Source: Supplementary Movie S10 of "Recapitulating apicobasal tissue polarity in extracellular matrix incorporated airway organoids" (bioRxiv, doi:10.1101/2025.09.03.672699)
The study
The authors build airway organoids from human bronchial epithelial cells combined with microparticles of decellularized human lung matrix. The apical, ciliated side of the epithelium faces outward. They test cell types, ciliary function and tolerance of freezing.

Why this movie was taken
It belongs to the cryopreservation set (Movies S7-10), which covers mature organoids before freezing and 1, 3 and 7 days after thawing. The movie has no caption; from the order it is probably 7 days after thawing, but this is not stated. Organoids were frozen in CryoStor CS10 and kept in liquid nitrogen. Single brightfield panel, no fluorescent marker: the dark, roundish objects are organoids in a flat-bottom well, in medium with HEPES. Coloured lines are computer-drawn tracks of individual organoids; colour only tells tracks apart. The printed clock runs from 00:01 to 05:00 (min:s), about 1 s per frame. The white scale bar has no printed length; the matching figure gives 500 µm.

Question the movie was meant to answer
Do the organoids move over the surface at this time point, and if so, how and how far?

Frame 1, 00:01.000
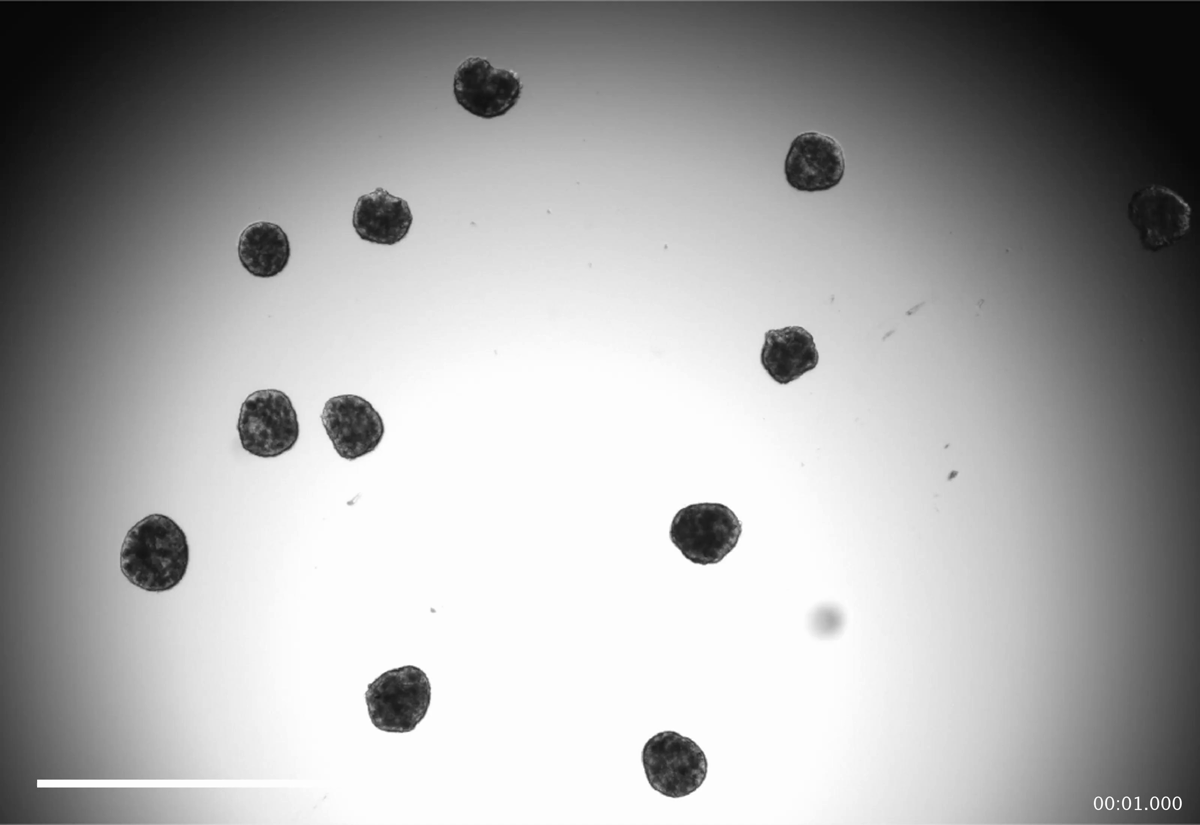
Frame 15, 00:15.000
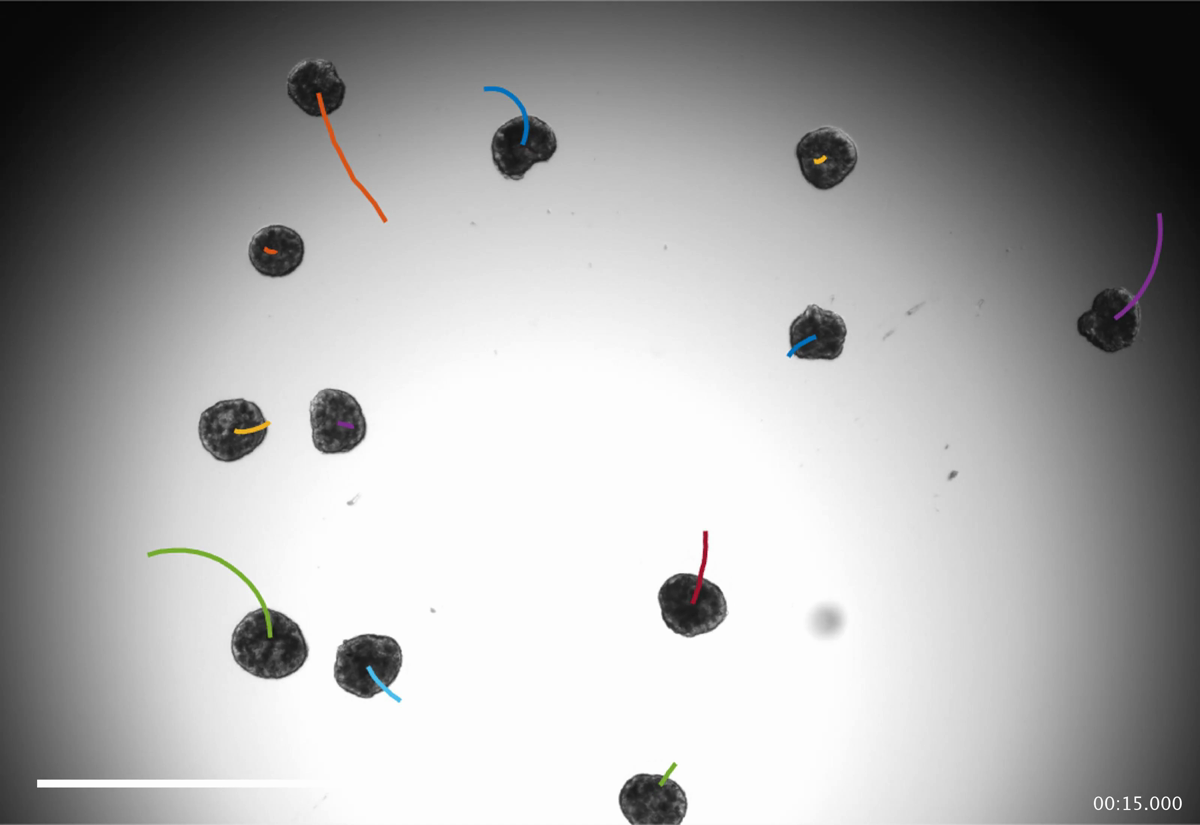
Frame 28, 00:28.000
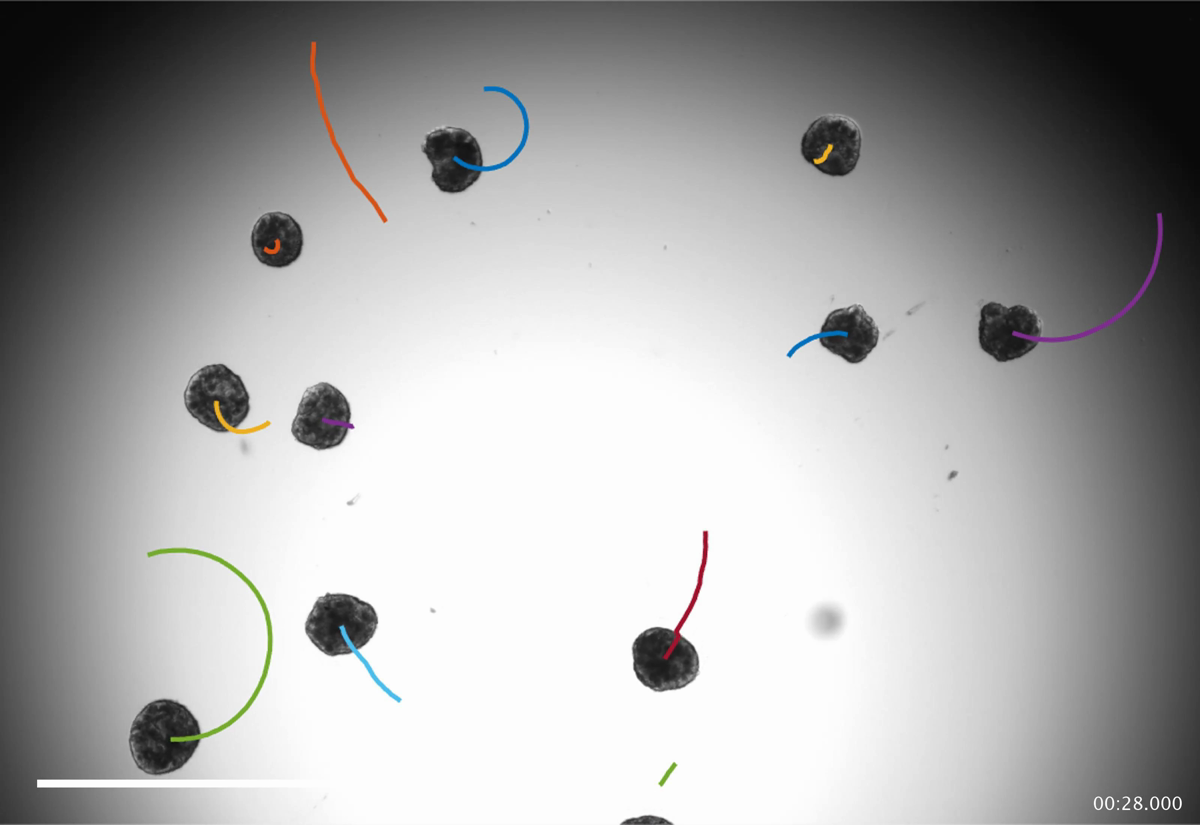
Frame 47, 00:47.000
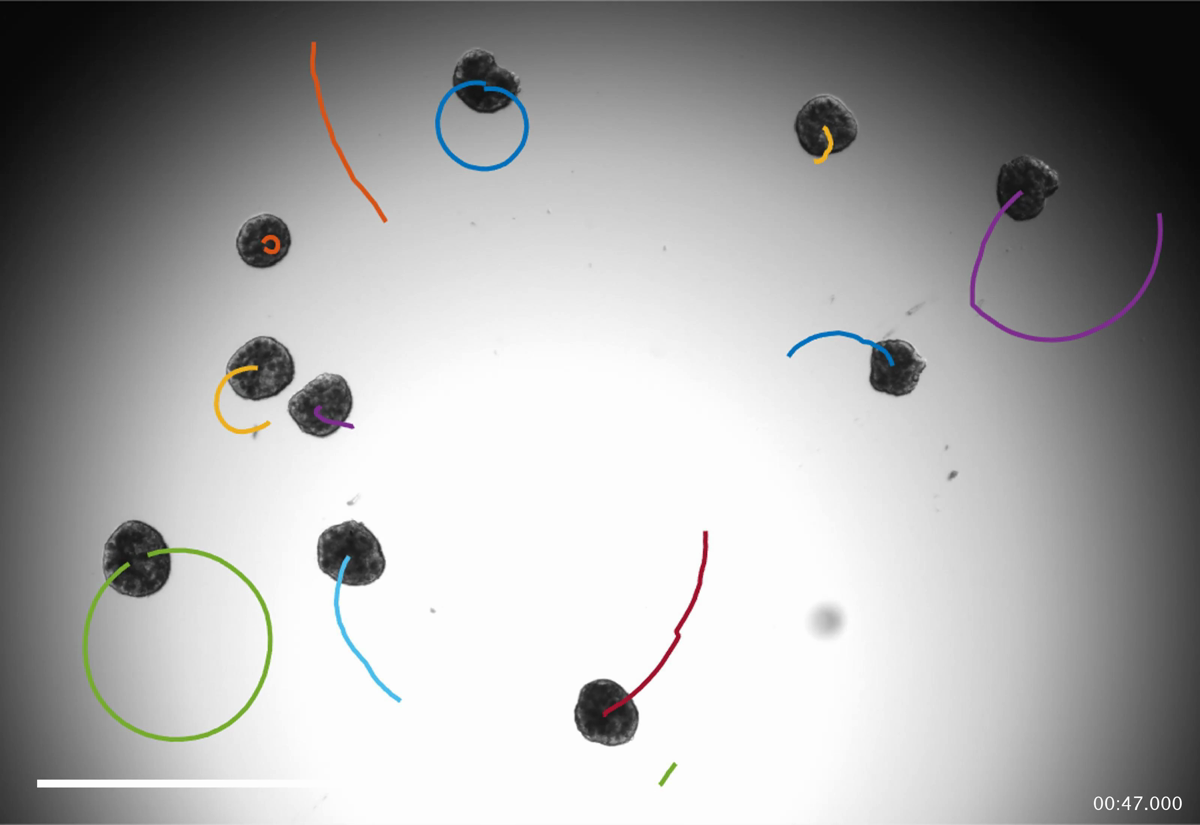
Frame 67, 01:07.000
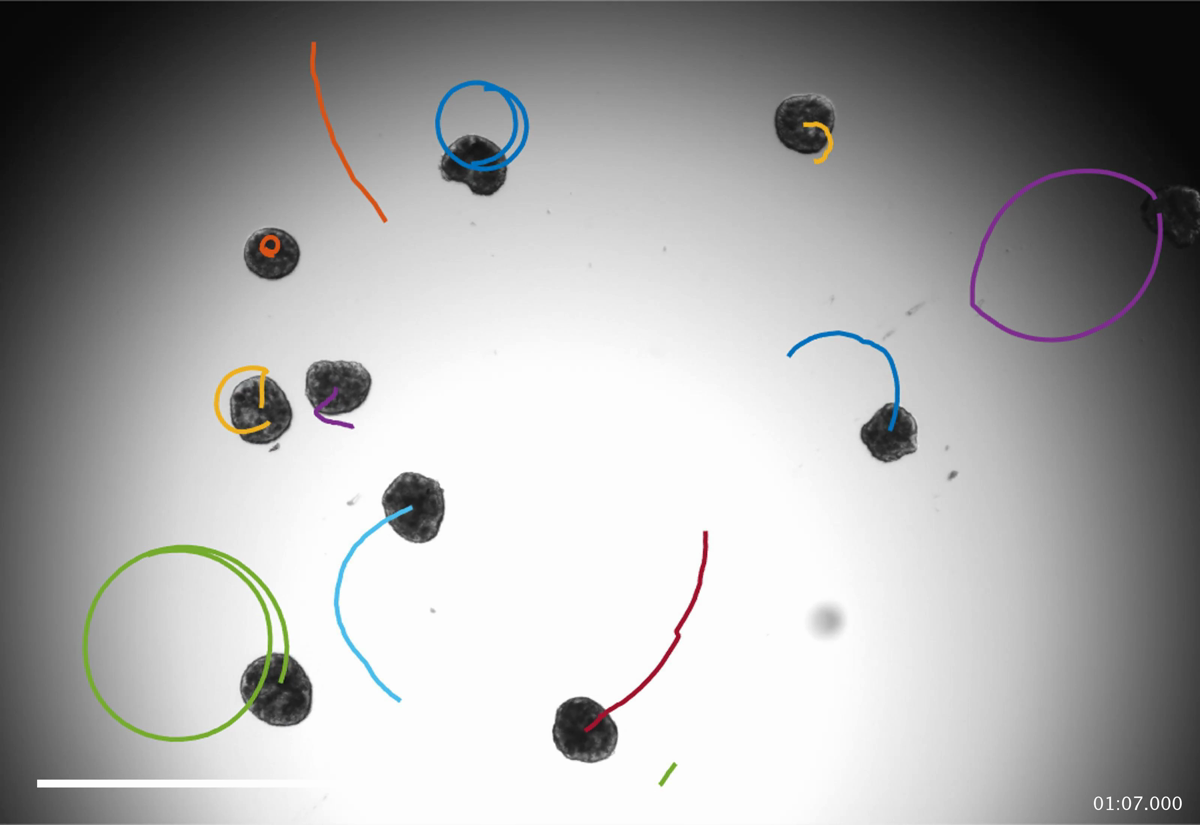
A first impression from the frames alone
Each organoid has its own persistent turning sense, and both senses coexist. Seen: the largest, notched, lobed and several slower bodies mostly turn clockwise, while the smallest, the slow upper-right swimmer, the upper-edge entrant and the organoid from below turn anticlockwise, often for minutes. Both occur on the same floor at once, so a shared current or a single wall effect does not explain it. Individual cilia have a fixed molecular chirality (established), yet the organoid's handedness varies, so it is probably set by how ciliated patches and tissue polarity are arranged, or by which face rests downward. A clockwise majority is not established with so few bodies.

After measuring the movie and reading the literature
Airway organoids mostly keep one turning direction
In five-minute films of human airway organoids moving on a dish floor, 48 of 61 kept turning one way almost all the time while swimming free, and of the 45 that turned at least half a circle, 25 went clockwise and 20 anticlockwise.

What could not be tested comes first: no cilia are visible and nobody turned an organoid over, so what sets an organoid's turning sense is unknown here.

The sense itself is real. I retracked organoids in S10 and in S1, S4, S7, S8 and S9, measuring how each path bends and how each body's texture rotates. Of 61 bodies with enough contact-free frames, 48 kept one sign in at least 95% of active frames; 12 did not and one never moved. Many of the 12 hardly turn, five of them near-still bodies in the EHNA movie. Of 45 that turned at least half a circle, 25 went clockwise and 20 anticlockwise. S10 alone is 8 to 2, with two further anticlockwise bodies too briefly seen to count, so its clockwise excess does not generalise. Without the EHNA movie the count is 25 to 17.

Body spin and path turning agree almost exactly (r = 0.998, slope 1.00, same sign in 51 of 51 track pieces), though both rely on one centroid. In the notched organoid the notch visibly goes round once per orbit. This is what thrust and torque fixed in the body produce. A shared current or one-sided wall effect should not give both senses in one field, and position, size and neighbours did not predict sense.

Contact disturbs turning. In 15 of 17 events measurable before and after, the organoid regained its sense and about its rate; S10-1 regained it only weakly and S7-10 stopped. Three reversed while touching. Ten more events could not be followed. Two short reversals occurred without contact by my mask (S10-6, S9-12). The reader's refuting tests, frequent free reversals and dependence on location, were therefore run and did not refute, but exceptions exist.

That randomly arranged ciliated patches set the sense is inferred from the near-even split. Equally open is whether the sense belongs to the organoid or to the face lying down: texture was recognisable from start to end in 22 of 42 bodies. EHNA reduces turning but 3 of 8 bodies still made 1.4-3.7 turns.

The paper describes swirling, draws the loops in Fig. 5C and 6I and plots only speed. Anthrobots already show persistent circling linked to cilia asymmetry, and AggreBots measure rotation and curvature. What remains is a signed count and the spin-path locking. The 2022 rotating-organoid paper was unreadable. The movie's 500 um bar is doubtful.

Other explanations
(1) Shared current: predicts one sense or a spatial map; against, both senses in one field and no position or neighbour effect. Flow was not measured. 0.03.
(2) Floor effect imposing one sense: against, 25:20. 0.04 for the sign; floor may affect rate.
(3) Tracking or overlay artefact: against, two measures agree in 51/51 and the notch visibly turns once per orbit; for, overlay spoils S1-3. 0.02 overall.
(4) Sense belongs to the face resting down, not to the whole organoid: cannot be separated. Start and end textures match above the 99% null in 22 of 42 bodies; in the other 20 a change of face, lighting, occlusion or overlay cannot be told apart. No flip test exists. 0.4.
(5) Shape (notch or lobe) sets sense: round bodies also turn both ways; too few lobed bodies to test.

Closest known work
Nearest opened: PMC10811512 (Anthrobots 2023; passages): human-lung ciliated bots with circular, linear and curvilinear motion; circulars most persistent (92.1% stay circular over the next 30 s) and linked to asymmetric cilia. Same: persistent circling. Left as new: signed sense counts, one-to-one spin-path locking, sense kept in most measurable collisions.
PMC12467051 (AggreBots 2025, same group; passages): speed, rotational velocity and path curvature; placement of active and immotile blocks changes motion. No CW/CCW count in passages read.
PMC12376695 (Anthrobot life cycle; keyword passages): gyration and angular-speed indices; no handedness found.
PMC9356180 (rotating apical-out organoids 2022): tried, not readable; it may report rotation sense, so novelty is uncertain.

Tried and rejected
Clockwise majority: 8:2 in S10, 25:20 over six movies. Position, size, neighbour effects: none detected. Same face always up: only 22/42 pass, not claimed. 'Every collision leaves sense unchanged': 15/17, narrowed. S1-3 orbiting without spinning: overlay artefact. Speeds in um/s: scale uncertain. First batch tracking gave no output and was rerun.

